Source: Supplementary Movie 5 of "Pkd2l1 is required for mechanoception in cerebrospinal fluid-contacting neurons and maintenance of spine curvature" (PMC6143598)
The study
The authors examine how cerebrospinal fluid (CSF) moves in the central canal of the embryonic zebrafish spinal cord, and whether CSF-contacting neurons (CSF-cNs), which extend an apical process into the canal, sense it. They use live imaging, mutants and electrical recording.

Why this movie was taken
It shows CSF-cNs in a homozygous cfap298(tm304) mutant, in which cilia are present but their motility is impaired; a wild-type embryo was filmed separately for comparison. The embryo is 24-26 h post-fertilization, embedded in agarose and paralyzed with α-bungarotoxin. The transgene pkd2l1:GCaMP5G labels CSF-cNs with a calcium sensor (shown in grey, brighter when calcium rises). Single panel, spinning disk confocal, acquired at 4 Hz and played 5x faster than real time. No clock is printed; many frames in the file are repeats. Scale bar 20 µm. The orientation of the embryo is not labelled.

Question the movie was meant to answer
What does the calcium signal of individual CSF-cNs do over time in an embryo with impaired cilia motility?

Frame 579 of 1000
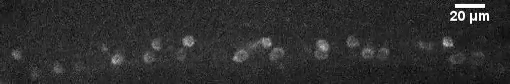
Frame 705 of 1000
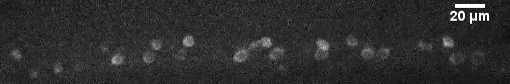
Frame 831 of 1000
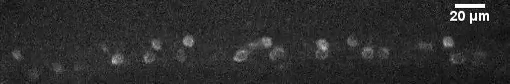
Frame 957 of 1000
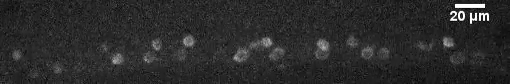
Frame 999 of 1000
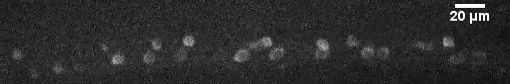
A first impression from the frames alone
One CSF-cN fires an isolated two-part calcium transient with a fast first rise and a slower second one, in a nearly silent population. Frames: the soma is at its neighbour's level around frame 856, outshines it at 884 and is back by 913. The notes measured about 70% and then nearly 50% above rest, with the neighbour flat. Known: Pkd2l1 openings can trigger spikes in these high-resistance cells. Inference: a neuron with little ciliary drive can still produce a strong event on its own. The two different rise times suggest two modes of entry, such as a spike burst followed by spread-out spiking or long channel openings. Long silence followed by a cluster also differs from uniform, independent firing, though one episode cannot establish that.

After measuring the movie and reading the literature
One lone double flash in a quiet neuron
In one fish embryo with faulty cilia, 1 of 22 measured spinal fluid-contacting neurons gives a large two-humped calcium signal, but the paper already plots what is almost certainly this same trace, and clustered signals are common in a normal embryo.

What cannot be tested comes first: no electrical recording exists for this cell and no second cfap298 movie is available, so the cause of the event is open. Everything below about this mutant rests on one event in 1 of 22 cells in one embryo.

At one day of development, neurons lining the spinal canal are normally busy, probably because they sense fluid flow through the channel Pkd2l1. In the cfap298 mutant, cilia beat poorly and the neurons fall nearly silent. One of them nevertheless gave a strong signal in two parts.

The signal is real. A cell body next to a flat ring-shaped neighbour jumps to about 80% above rest at frames 849-851, drops below 20% at 865-867, climbs more gradually to about 55% around 877-887, and is back by about 907. The light fills the soma, nothing saturates, drift is below a pixel, the other cells do not rise, and the kept frames are distinct. Four other cells have 10-14% bumps, so the field is nearly silent, not silent.

Are there two modes of entry? If the episode is two events, the second does rise more slowly, about 2.7 samples against 1.0. Two identical events do not explain it. But three overlapping events with a single rise and decay fit best (BIC 82, against 101-104 for two events with free rises), and simulations show that the data can tell these models apart. In wild type, close pairs are common, 107 in 12 of 21 cells, although only 9 show the fast-high then slow-low order; none of 5 pairs in the pkd2l1 mutant does. A cluster of ordinary events is therefore sufficient, at about 75%, and two modes remain possible.

Pkd2l1 cannot be credited or excluded. In the pkd2l1 mutant movie, 3 of 15 cells have soma-filling events, so a strong event does not require it. Yet the protein is in place in cfap298 mutants (Supp. Fig. 5), and some flow may remain.

The paper already plots this. In Fig. 2d, one of 20 mutant traces is flat except for a sharp peak and then a slower, lower one. Onset, peak, trough, second peak and end lie at 0.841, 0.849, 0.865, 0.881 and 0.90 of the trace; in the movie, at 0.845, 0.85, 0.865, 0.88 and 0.90. I infer the same recording. The text says 'nearly abolished' and does not, where I read, mention the shape.

Loss of the Reissner fibre also reduces rather than removes this activity, and mouse cells of this type make calcium spikes of two sizes.

Verdict: the observation is right; residual activity is already plotted in the source; the two-mode mechanism is not established by one episode. Interest is low.

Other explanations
(1) Two modes of entry (spike burst, then spread-out spiking or long channel openings): about 20%. For: hump 2 slower in the two-event fits; the shape is uncommon in controls. Against: three identical-kinetics events fit better, BIC 82 vs 101-104. One event in one cell; untested electrically. Spread-out spiking is partly the same as the best explanation. (2) Source of the depolarisation, a separate question, untested: Pkd2l1-dependent or not. In the pkd2l1-/- movie 3 of 15 ROIs have soma-filling events (x≈123, 130, 175), so the channel is not necessary for a strong event; but Pkd2l1 protein is present at apical processes in cfap298 mutants (Supp. Fig. 5), so it may act here. (3) Residual ciliary flow or contact with other canal structures: untested; motility is impaired, not shown absent. (4) Focus, drift, repeated-frame or compression artefact: under 2%. (5) Muscle contraction: under 5%; embryo paralysed, no shift.

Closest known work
Nearest: PMC6143598 (source, opened) plots this event in Fig. 2d and says activity is nearly abolished; what is left is only a description of the two-part shape. PMC7591253 (opened, passages): at 28-30 hpf in the same line, scospondin mutants lacking the Reissner fibre lose 39-53% of ventral CSF-cN activity, so residual transients remain; different mutant, no rise-time analysis. PMC9860393 (opened, passages): mouse CSF-cNs make calcium spikes of two amplitudes via T-type and high-voltage channels; differs in species and in measuring amplitude, not rise. PMC9464966 (opened, keyword passages): scoliosis model, only cites CSF-cN activity.

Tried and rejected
One event split by repeated frames: rejected (one-event BIC 237). Only odd frames are decoded; a request for an even frame returns the odd one before it, so within-pair repeats were not seen directly. Focus or drift: rejected. My first two-event fit hit parameter bounds and was unfair; redone with wider bounds, it did not improve (slow rise still at its limit, meaning an almost linear climb). Dropped from my first draft: that wild type is 'full of' the same fast-then-slow shape; it is 9 of 107 pairs. Went against me: two identical events fail, and hump 2 is slower under any two-event fit. Movie 6 edge signals (x≈243) look like drift and were not used; the second peak assigned to x≈123 is probably bleed from x≈130. Some Movie 4 cells look clipped, so wild-type amplitudes were not compared.

